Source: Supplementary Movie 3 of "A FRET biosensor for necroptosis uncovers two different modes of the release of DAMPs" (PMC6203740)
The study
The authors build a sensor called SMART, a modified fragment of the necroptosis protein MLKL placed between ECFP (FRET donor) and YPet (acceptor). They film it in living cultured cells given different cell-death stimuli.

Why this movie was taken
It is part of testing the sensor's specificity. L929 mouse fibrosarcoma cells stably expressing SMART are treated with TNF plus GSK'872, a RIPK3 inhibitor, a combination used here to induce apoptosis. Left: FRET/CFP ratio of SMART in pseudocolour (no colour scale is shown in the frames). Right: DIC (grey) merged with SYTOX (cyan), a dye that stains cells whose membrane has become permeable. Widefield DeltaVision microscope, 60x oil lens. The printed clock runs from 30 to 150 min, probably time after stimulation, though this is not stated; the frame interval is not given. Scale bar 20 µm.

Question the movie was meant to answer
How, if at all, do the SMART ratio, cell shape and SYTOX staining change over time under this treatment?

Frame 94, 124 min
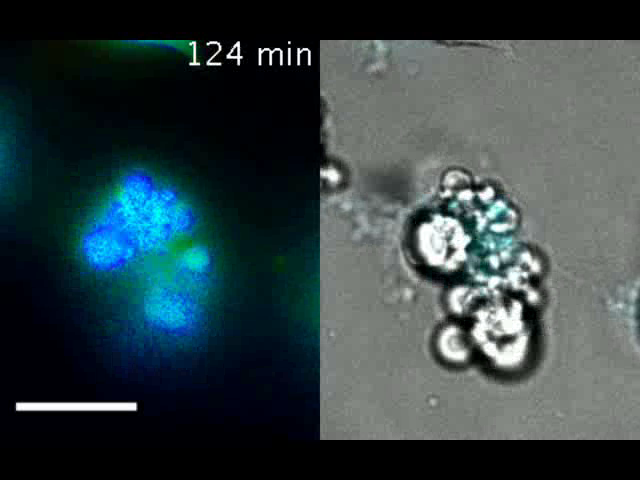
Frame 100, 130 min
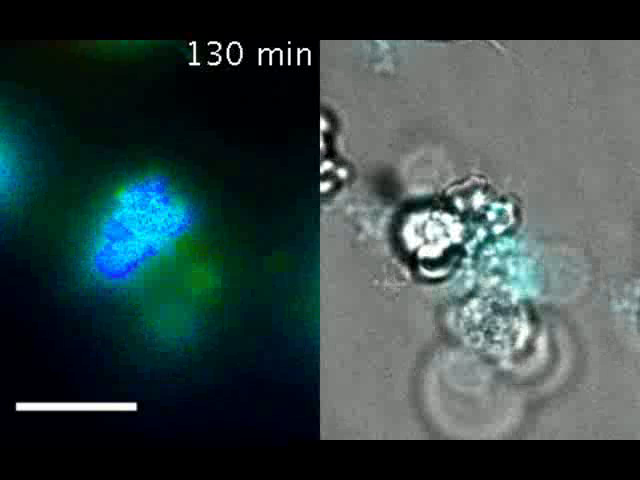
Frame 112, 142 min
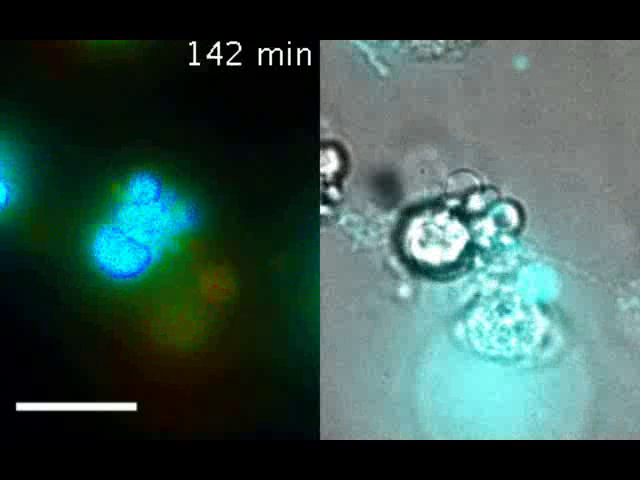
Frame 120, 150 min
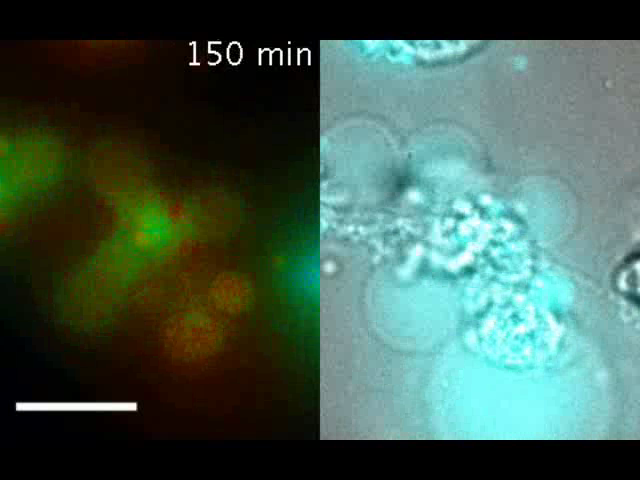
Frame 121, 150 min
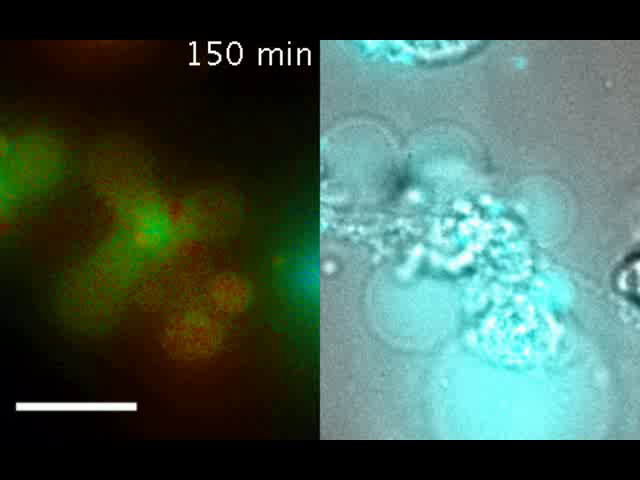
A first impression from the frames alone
SMART ratio jumps across the whole dying cell in one step, before blebs stain strongly with SYTOX. Seen: at 144 min the cell is refractile with near-original ratio. At 146 min the ratio has moved strongly the other way across body and blebs, contrast has softened, SMART is still readily visible and bleb SYTOX is weak. By 150 min sensor fades and dye rises. This is the movie's largest ratio change, and it occurs with RIPK3 kinase inhibited. Inference: ion, pH or calcium entry through small pores, or background exposed by sensor loss, could shift the ratio; a real change in the MLKL fragment is not excluded. The sensor may thus report the first step of membrane failure as well as necroptosis.

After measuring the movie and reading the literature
Necroptosis sensor shifts when non-necroptotic cells burst
In four of the four non-necroptotic cells measured (three apoptotic, one poisoned with CCCP), a sensor meant to react only to necroptosis shifted towards its "on" colour as the cell swelled and burst; the cause is untested.

L929 cells given TNF and the RIPK3 inhibitor GSK'872 die by apoptosis: they shrink, bleb and later lyse. Does the SMART ratio jump at lysis, and what would that mean?

The cause cannot be tested from these files: there are no raw channels, pH readings, MLKL-free fusion or knockouts. What follows is a seen change with an inferred cause.

Seen. The central cell stays blue-cyan until 144 min. At 146 min it loses refractility, blebs swell, and body and blebs turn green; by 150 min they are yellow-green and fading. On the paper's scale the body goes from about 0.62 to 0.69, 0.79 and 0.82: two steps and a tail, not one. All 3 of 3 lysing cells followed do this at their own lysis.

Is it the sensor? A uniform background cannot change the slope of FRET against CFP within a frame, yet in the central cell it rises from 0.600 to 0.679 at 146 min, with dim blebs and bright body on one line. Against this, reddish haze was already building before the step, the lower cell's slope fell back while its mean ratio rose, and a background that follows cell thickness is not excluded. Later hue depends on brightness and dye-filled areas turn red, so the last minutes are contaminated.

Movie 4 (CCCP, one cell) is the most useful comparison. Its slope rises from 0.767 to 0.836 between 172 and 176 min, with SYTOX only at about 180 min. Dye cannot be the only cause there. But dim pixels shift more than bright ones, intensity falls together, and the paper's trace shows no step. In Movie 1, one necroptotic cell, rupture brings no change, though near the ceiling. The order 'ratio before dye' is thus clear in 1 of 4 non-necroptotic cells.

Inference. I favour a change in the fluorescent proteins' environment when the barrier fails, most simply acid cytosol returning to medium pH, with bleed-through later. Acid quenching of YFP, reversed by buffering, is published in plants; graded permeability before SYTOX is known in L929 secondary necrosis. Exposed background is the chief rival. An MLKL response is less likely, not excluded.

The paper says apoptosis gives no increase; Fig. 3e stops just before the jump. Fig. 6c and Supplementary Fig. 4d plot rises near SYTOX positivity, while 4e does not. The later mouse paper reports a fall at rupture in necroptosis.

Value: a practical caution that SMART values after swelling may not be specific. The necroptotic rise precedes lysis in Movie 1, so the sensor's main use stands.

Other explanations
1. Exposed autofluorescence or other non-uniform background as sensor is lost: about 0.25. For: corpse residue is orange (ratio about 0.92); a local cell-shaped red background of V about 0.09-0.18 would mimic the first step (my arithmetic); Movie 4 shift is brightness-dependent; haze was building before 146 min. Against: at 146 min in the central cell the ratio is nearly independent of brightness.
2. SYTOX Orange bleed-through alone: about 0.1 for the first step. For: real bleed exists, and dye rises together with the ratio in the left cell. Against: Movie 4 steps with no dye; the saturated bubble itself gives only V about 0.1. It probably contributes much at 148-150 min.
3. Genuine response of the MLKL fragment: about 0.1. For: fragment mutants lose the necroptotic response (text). Against: GSK'872 present; the shift comes at lysis, not tens of minutes earlier as in Movie 1; also seen with CCCP.
4. Optics, focus or crowding when a round refractile cell flattens: about 0.1. For: simultaneous loss of refractility. Against: blebs and body agree; no change at Movie 1 swelling (but near ceiling).
5. Display or splice artefact: rejected; in the same frames the left cell keeps its hue and changes only at its own lysis.

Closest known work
Nearest: PMC6203740 (source, opened): Fig. 6c and Supp. Fig. 4d already plot rises in apoptotic cells approaching SYTOX positivity, uncommented in what I read. Left as new: the abrupt shift at lysis in L929, cut off in Fig. 3e, and a similar shift before SYTOX in one CCCP cell.
PMC9722793 (opened in part; SMART mice): no increase in apoptosis or pyroptosis, and an abrupt DECLINE at rupture in necroptotic macrophages, attributed to sensor release; opposite in direction, which counts against a general rule.
PMC3009963 (opened in part; plant cell death): YFP quenched by cytosolic acid and restored at pH 7. Same principle; plant, single YFP, imposed buffering.
PMC8720079 (opened in part): in L929 secondary necrosis small dextrans enter before SYTOX Blue staining; no FRET sensor.
PMC8471286 (search abstract only): YFP FRET sensors are artefact-prone through pH sensitivity.

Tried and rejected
Splice/repeat artefact (only paired duplicate frames). Uniform background as sole cause in the central cell. SYTOX bleed as sole cause (Movie 4). Hue-versus-brightness confound in intact cells: early dim pixels stay at hue about 162-176. Positive and negative control for the slope: it sees Movie 1's necroptotic rise (0.665 -> 0.969) and stays at 0.59-0.60 in the left cell until its own lysis. Per-bleb slopes before 146 min were discarded because the blebs were not yet there. Limits: compressed pseudocolour, no raw channels, clipped brightness, assumed linear colour bar, four non-necroptotic cells in all.

